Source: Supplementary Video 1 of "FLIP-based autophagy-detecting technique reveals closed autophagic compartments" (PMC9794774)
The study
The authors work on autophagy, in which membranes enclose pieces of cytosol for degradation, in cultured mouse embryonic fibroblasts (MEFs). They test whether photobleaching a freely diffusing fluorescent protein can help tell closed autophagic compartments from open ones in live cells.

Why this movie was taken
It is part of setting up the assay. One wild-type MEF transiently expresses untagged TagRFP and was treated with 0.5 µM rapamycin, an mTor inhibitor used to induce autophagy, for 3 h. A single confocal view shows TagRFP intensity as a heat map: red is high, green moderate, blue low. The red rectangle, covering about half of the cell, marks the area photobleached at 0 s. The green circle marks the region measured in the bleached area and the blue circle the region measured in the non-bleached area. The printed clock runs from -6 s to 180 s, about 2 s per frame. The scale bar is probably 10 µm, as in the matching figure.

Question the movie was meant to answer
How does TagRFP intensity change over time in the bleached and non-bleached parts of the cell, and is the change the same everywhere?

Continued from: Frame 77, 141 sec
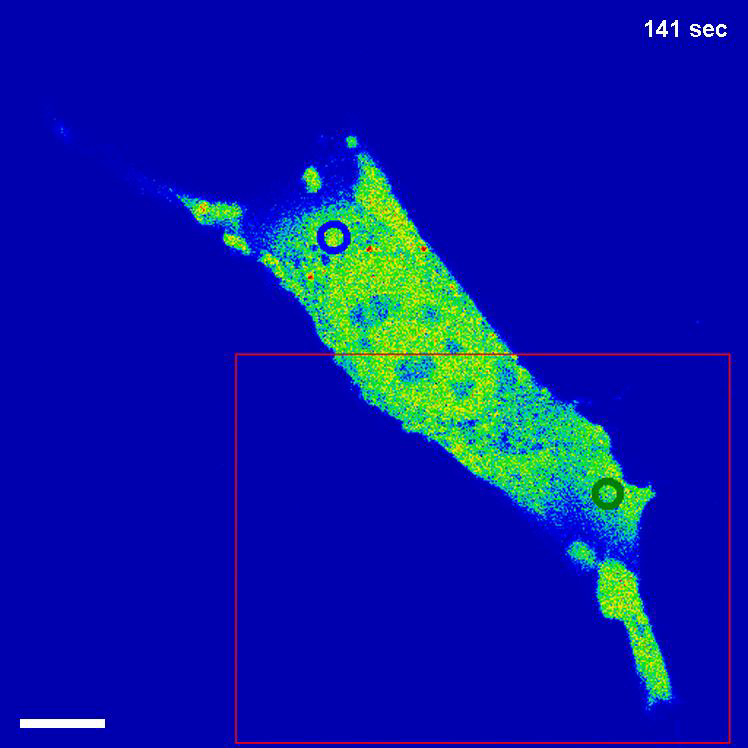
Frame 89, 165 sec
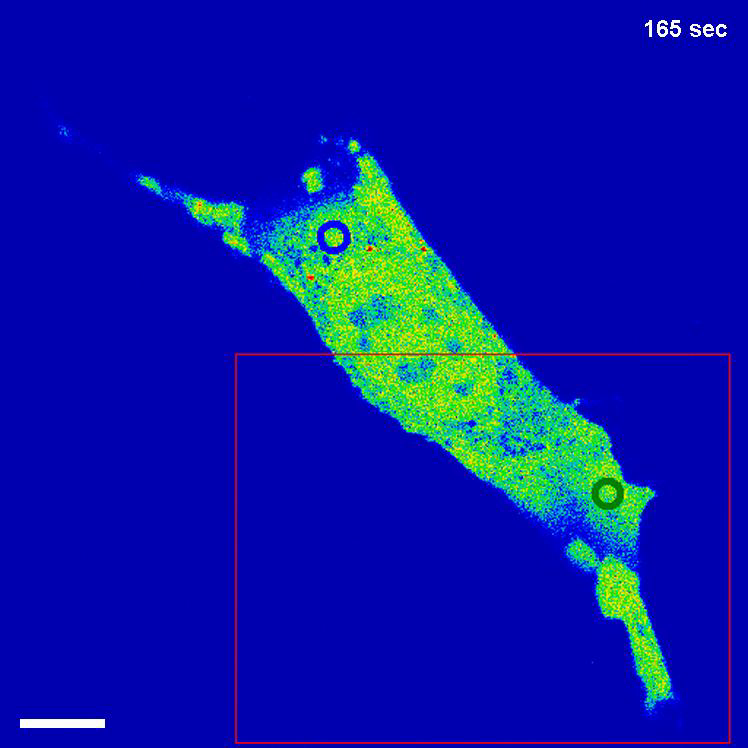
TagRFP stays mixed, and the measured non-bleached region shows no directional change from 141 to 165 s. Intact and bleached molecules presumably still cross the cell, but they are now too well mixed for exchange to alter the signal.

The clearest change is in the cell's thin parts, which begin to brighten again at both ends. Along the long unbleached process, a stretch that had been almost dark gains a small swelling from about 157 s, which then brightens steadily. Over the same interval the thin unbleached margin and the neck before the swellings in the bleached half also brighten, and the measured bleached region rises by several percent. The swellings and nucleus stay level, so renewed diffusion explains this poorly. A return of the thin parts to the optical section, or a cell-wide thickening, accounts for both ends at once better than cytoplasm bulging into one process, and supports the same kind of shift as the cause of their earlier fading.

In the bleached half, dark vesicles beside the nucleus shift modestly but remain dark, so they still exclude TagRFP. The three small spots in the unbleached cytoplasm stay bright and nearly in place, so their TagRFP remains trapped or immobile.

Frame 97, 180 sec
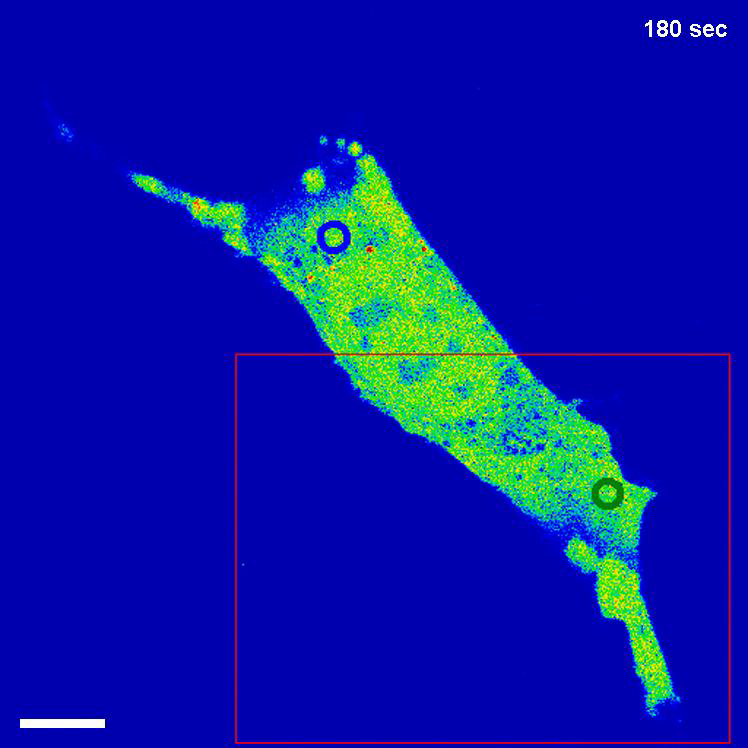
TagRFP remains at its new steady state to the end of the movie: from 165 to 180 s, neither measured region shows a directional change. The final level is similar in both halves and below the starting level, as expected when one reduced pool of intact TagRFP is shared by the whole cell. The route there differed by place: the nucleoplasm evened out within seconds, while the cytosol took about 100 s.

The three small spots remain above the mixed cytosol, although one looks weaker in the last frame, within its flicker. They behave as a closed compartment should in this assay, but without an autophagy marker they could equally be aggregates. The vesicles beside the nucleus rearrange slightly and stay dark.

The swelling on the long unbleached process lengthens and joins more continuously with its base, where the bright patch also regains signal. The neck before the swellings and the fine extensions at the tip of the far process brighten too, at the opposite end of the cell. This shared timing makes a return of thin parts to the optical section, or a cell-wide change in height, more likely than cytoplasm flowing into one process.

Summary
Untagged TagRFP diffuses through the fibroblast's cytosol and crosses the nuclear envelope more slowly, so its spread after bleaching shows which spaces are connected. Before the bleach (-6 to 0 s), it was high throughout the cell. By 10 s the bleached half was dark, with a slope of signal across its border. Intact molecules moved in and bleached ones moved out, so one half brightened as the other dimmed. The signal summed over the cell hardly changed from about 27 to 72 s, which fits exchange rather than new fluorescence.

The nucleoplasm evened out by about 15 s but stayed at a level between the two cytosolic halves, as expected if nuclear pores slow exchange. TagRFP reached the cytosol around the measured bleached region from about 21 s and the far process by 27 s. The far end filled fastest from 35 to 48 s. Net exchange slowed by 72 s and was nearly over by 118 s, leaving a lower, shared level until 180 s. Vesicles beside the nucleus remained dark, while three small spots in the unbleached cytoplasm stayed bright. The movie shows no autophagy marker, so neither can be identified as autophagic. Thin cytoplasm at both ends faded until about 120 to 145 s and then partly returned, probably through a change in focus or cell height.

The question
TagRFP falls sharply in the bleached half and then recovers, while the non-bleached half declines, until both reach a similar level below the start. The frames at 15, 35 and 118 s show this, and 180 s confirms the plateau. The change is not the same everywhere: the nucleoplasm mixes within seconds, cytosol in the body of the bleached half is halfway recovered at about 20 to 31 s on the clock, and the far process only at about 43 s. Three spots hardly follow the decline.

The movie answers the question clearly for the direction and pattern of change in this cell. It answers only partly for amounts and rates, because the pre-bleach signal sits near the top of the heat map, small late changes in the bleached region coincide with the shift in thin cytoplasm, and this is one cell without a plotted curve.

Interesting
1. Three small spots in the unbleached cytoplasm keep their TagRFP from about 35 to 180 s. I am confident that it exchanges little, but unsure whether it is enclosed or aggregated. Imaging LC3 and a lysosome marker alongside TagRFP, bleaching single spots, and repeating this in autophagy-deficient cells would help separate these.

2. The nucleus mixes internally by 15 s while a step remains at its envelope, fading over the next minute or two except beside the vesicles. Pore passage probably limits exchange; I am fairly confident, although cytosolic diffusion also shapes the step. In COS-7 cells, EGFP of similar size re-equilibrated across the envelope within 5 min (PMC2843706). Bleaching only the nucleus, using fluorescent proteins of different sizes, would measure it here.

3. Thin cytoplasm fades at both ends of the cell, including the long unbleached process and the neck of the bleached half, and brightens again after about 145 s. A large vesicle also came into view beside the nucleus during the bleach. The shared timing makes me fairly confident that this is a change in focus or cell height rather than flow into one process, but not which. Z-stacks with a membrane marker and a focus lock, with and without bleaching, would tell these apart and show whether the bleaching light makes the cell contract.

